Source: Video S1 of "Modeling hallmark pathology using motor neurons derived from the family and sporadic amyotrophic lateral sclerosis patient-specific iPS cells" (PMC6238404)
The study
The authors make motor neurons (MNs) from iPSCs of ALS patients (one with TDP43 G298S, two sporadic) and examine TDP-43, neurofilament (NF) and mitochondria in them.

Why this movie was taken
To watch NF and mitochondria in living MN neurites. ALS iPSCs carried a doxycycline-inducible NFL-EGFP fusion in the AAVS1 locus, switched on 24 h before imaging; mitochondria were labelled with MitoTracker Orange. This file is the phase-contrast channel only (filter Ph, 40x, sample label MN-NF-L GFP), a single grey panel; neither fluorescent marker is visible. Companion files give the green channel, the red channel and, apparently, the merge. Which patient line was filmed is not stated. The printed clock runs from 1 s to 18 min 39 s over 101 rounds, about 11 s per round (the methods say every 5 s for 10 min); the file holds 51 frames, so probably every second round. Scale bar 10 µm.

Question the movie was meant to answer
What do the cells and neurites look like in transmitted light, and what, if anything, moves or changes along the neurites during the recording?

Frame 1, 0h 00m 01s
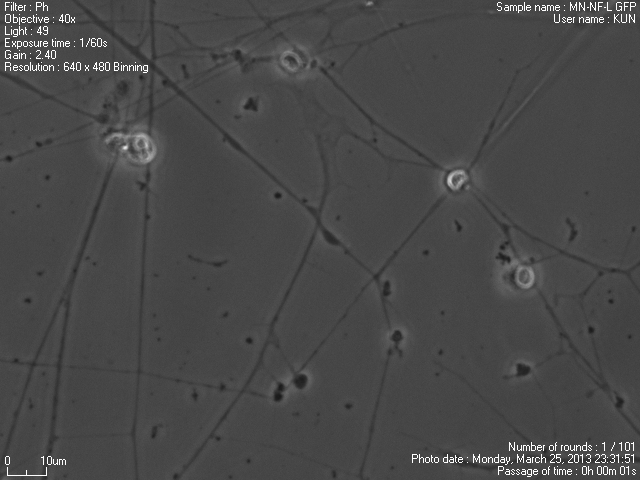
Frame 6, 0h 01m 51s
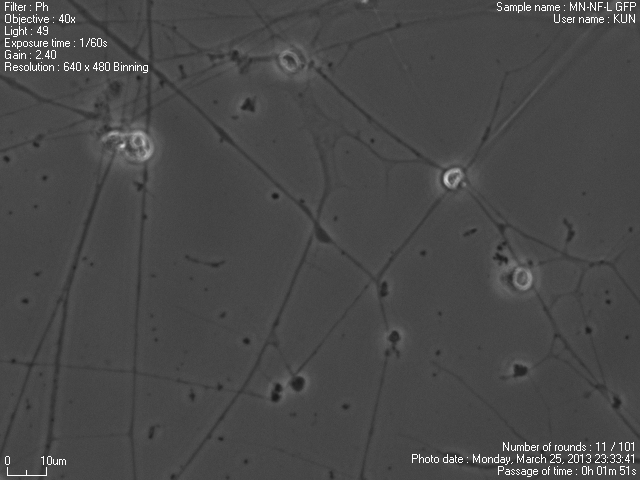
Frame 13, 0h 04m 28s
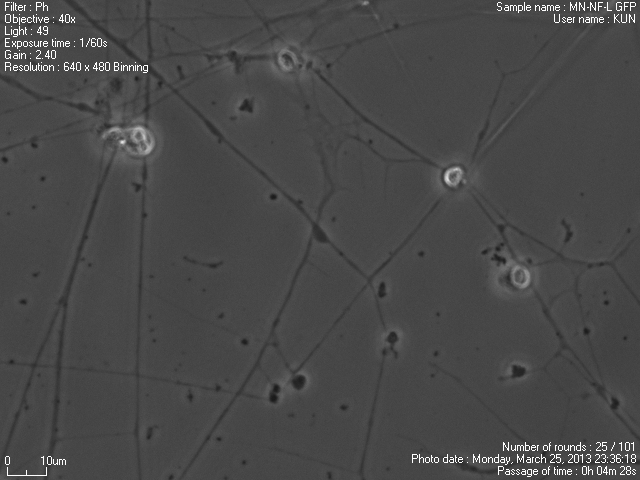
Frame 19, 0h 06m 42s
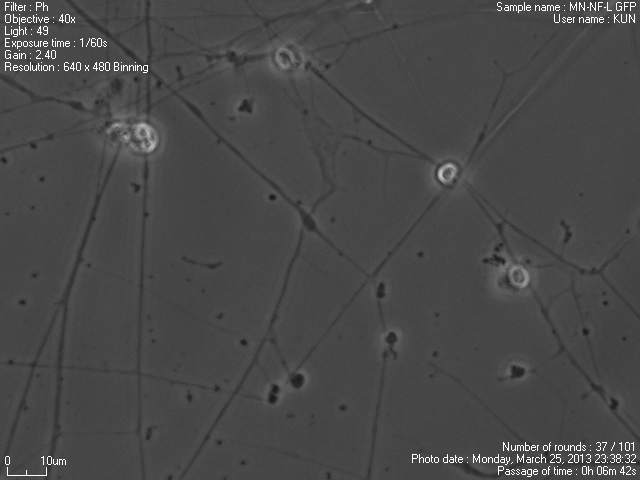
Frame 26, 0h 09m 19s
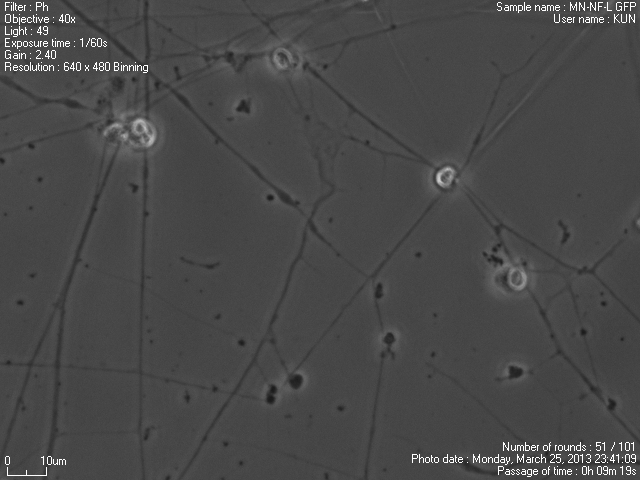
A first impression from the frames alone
Axon stretches, its lower end lets go, and it then recoils with two swellings riding along. Seen: the upper spindle moves up-left first while the lower swelling stays near the crossing. The gap grows from about 35 to about 39 µm, then returns to about 35 µm once the lower swelling slides clear (frames 19-26). Thickenings on the shaft between them move the same way. Known: axons behave as viscoelastic cables under tension, and docked organelles report bulk movement of the shaft. Inference: this is retraction of a whole axon held for a time by a distal adhesion, not transport of two cargo packs. If so, mitochondrial or NF tracks from this field that are not corrected for shaft movement would include false retrograde transport, which matters directly for the study's aim.

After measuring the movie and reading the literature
A paper's "inclusion" rides a retracting axon
In one filmed axon from ALS patient-derived neurons, the shaft lengthens by about 6 µm while its far end lags, then the end slides back carrying its swellings with it; the bright body that the paper calls an inclusion blocking mitochondria is the end of that axon's neurofilament-filled shaft.

What cannot be tested comes first: this is one axon in one recording, with no control line, no unlit field and no measure of force or adhesion. The companion movies are other channels of the same field.

Within those limits the first reader was right. After removing about 15 px of drift with six pieces of debris, three of three landmarks on the diagonal axon slide 22-24 µm to the upper left. The proximal spindle leads. In frames 6-12 it moves at 0.013 µm/s while the tip moves at 0.003; from frame 13 the tip goes at 0.045 µm/s. The gap between spindle and lower swelling goes from 34.6 to 40.5 and back to about 35 µm, against an error of 0.3 µm. The hold is not perfect: the swelling slips 1-2 µm in the first six frames.

The green channel shows that neurofilament signal stops at the lower swelling from the first frame. As this end speeds up, the thin thread just beyond it loses half its phase density, while five of five comparison stretches and the focus do not change. So something thin beyond the swelling leaves then. This fits release of a distal attachment, but slow spread of a pull through friction is not excluded, and the axon may have had a thin tail without neurofilaments.

Most mitochondria ride with the shaft. One of two that could be followed near the body moves away from it: a peak at its rear edge falls from 3.9 to 10.4 µm behind the tip between frames 5 and 25. A weaker one approaches and is lost before reaching it, so entry is unseen rather than disproved.

This bears on the paper because Fig 5b,c shows this field with the arrowhead on this swelling, and says the inclusion blocks mitochondria, at 0.204 µm/s. The measured speed is 0.045 µm/s, and it is shaft motion. The reason for the mismatch is a guess. Figs 4, 6 and 7 are fixed cells and are not touched by this film.

The trigger is open. Long blue exposures and a second receding bulb fit light damage; stable mitochondrial pattern in this shaft and three of four nearly still somas do not.

Bulk retraction with docked organelles (PMC5544698) and adhesion-arrested retraction (PMC7815929) are known. What remains new is narrow: one published 'inclusion' is the end of a retracting neurofilament-rich shaft.

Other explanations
1. Two cargo packs or an NF inclusion transported retrogradely (the paper's reading is joint NF and mitochondrial movement): about 5%. Against: the shaft between them moves too, with elastic spacing, and no NFL lies beyond the lower body.
2. Drift: under 1%. Real, but removed; debris static.
3. Retraction with no discrete attachment, the lag being slow spread of a proximal pull through substrate friction: about 30%. It also predicts proximal-first movement, and the early slip of the swelling fits it. Against: near-halt in frames 6-12, quick start at 13-14, and density loss in the distal thread. One event cannot decide.
4. The axon continues past the swelling as a thin NFL-poor process: about 30%, partly favoured by the density that leaves and the thin MitoTracker-positive thread that remains. Bulk retraction stands; 'axon tip' would not.
5. Dragging by its own soma: out of frame, untested. Visible somas moved at most about 6 µm, too little for 22 µm.

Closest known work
Nearest: PMC5544698 (passages opened). Docked mitochondria and phase-dense material report bulk shaft movement, and nocodazole causes bulk retraction at about 27 µm/h with raised tension. Same: bulk retraction with organelles. Differs: chick sensory axons, drug-induced, slower (here about 160 µm/h in the fast phase).

PMC7815929 (passages opened): cut axons retract, temporarily arrested by adhesion patches, then burst. Same: hold and release. Differs: transected axons.

PMC6890775 (passages opened): a blue-light spot on a neurite tip drove a 56 µm retraction in 10 min. Differs: focused laser, N2a cells.

PMC10185656, PMC8871895 (titles and openings only): NF accumulation in ALS iPSC motor neurons.

Left as new: only that one published NF 'inclusion' in an ALS motor neuron neurite sits at the end of a retracting NFL-rich shaft, so its published speed is largely shaft motion.

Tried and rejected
- Phase-only tracking of the lower swelling switched to a separate thickening left at the crossing; GFP used instead.
- Template tracking of the crossing and 'dot345' failed as the bulb passed; not used.
- 'Mitochondria lose granularity everywhere' and 'other cells shift 2-6 µm' (my earlier wording) withdrawn: measurements in checks do not support them.
- 'Both NFL bodies are tips' withdrawn: shown for 1 of 2.
- Mitochondria entering the body: bulb red signal rises 90 to 169 in frames 1-8 while the path median rises 90 to 116. One weak peak approaches (55.1 to 56.8 µm, frames 3-8) and is lost before the body. Entry is not seen but not excluded; dye oxidation or focus could raise the signal.
- NFL amount in the bulb: saturated, not measurable.

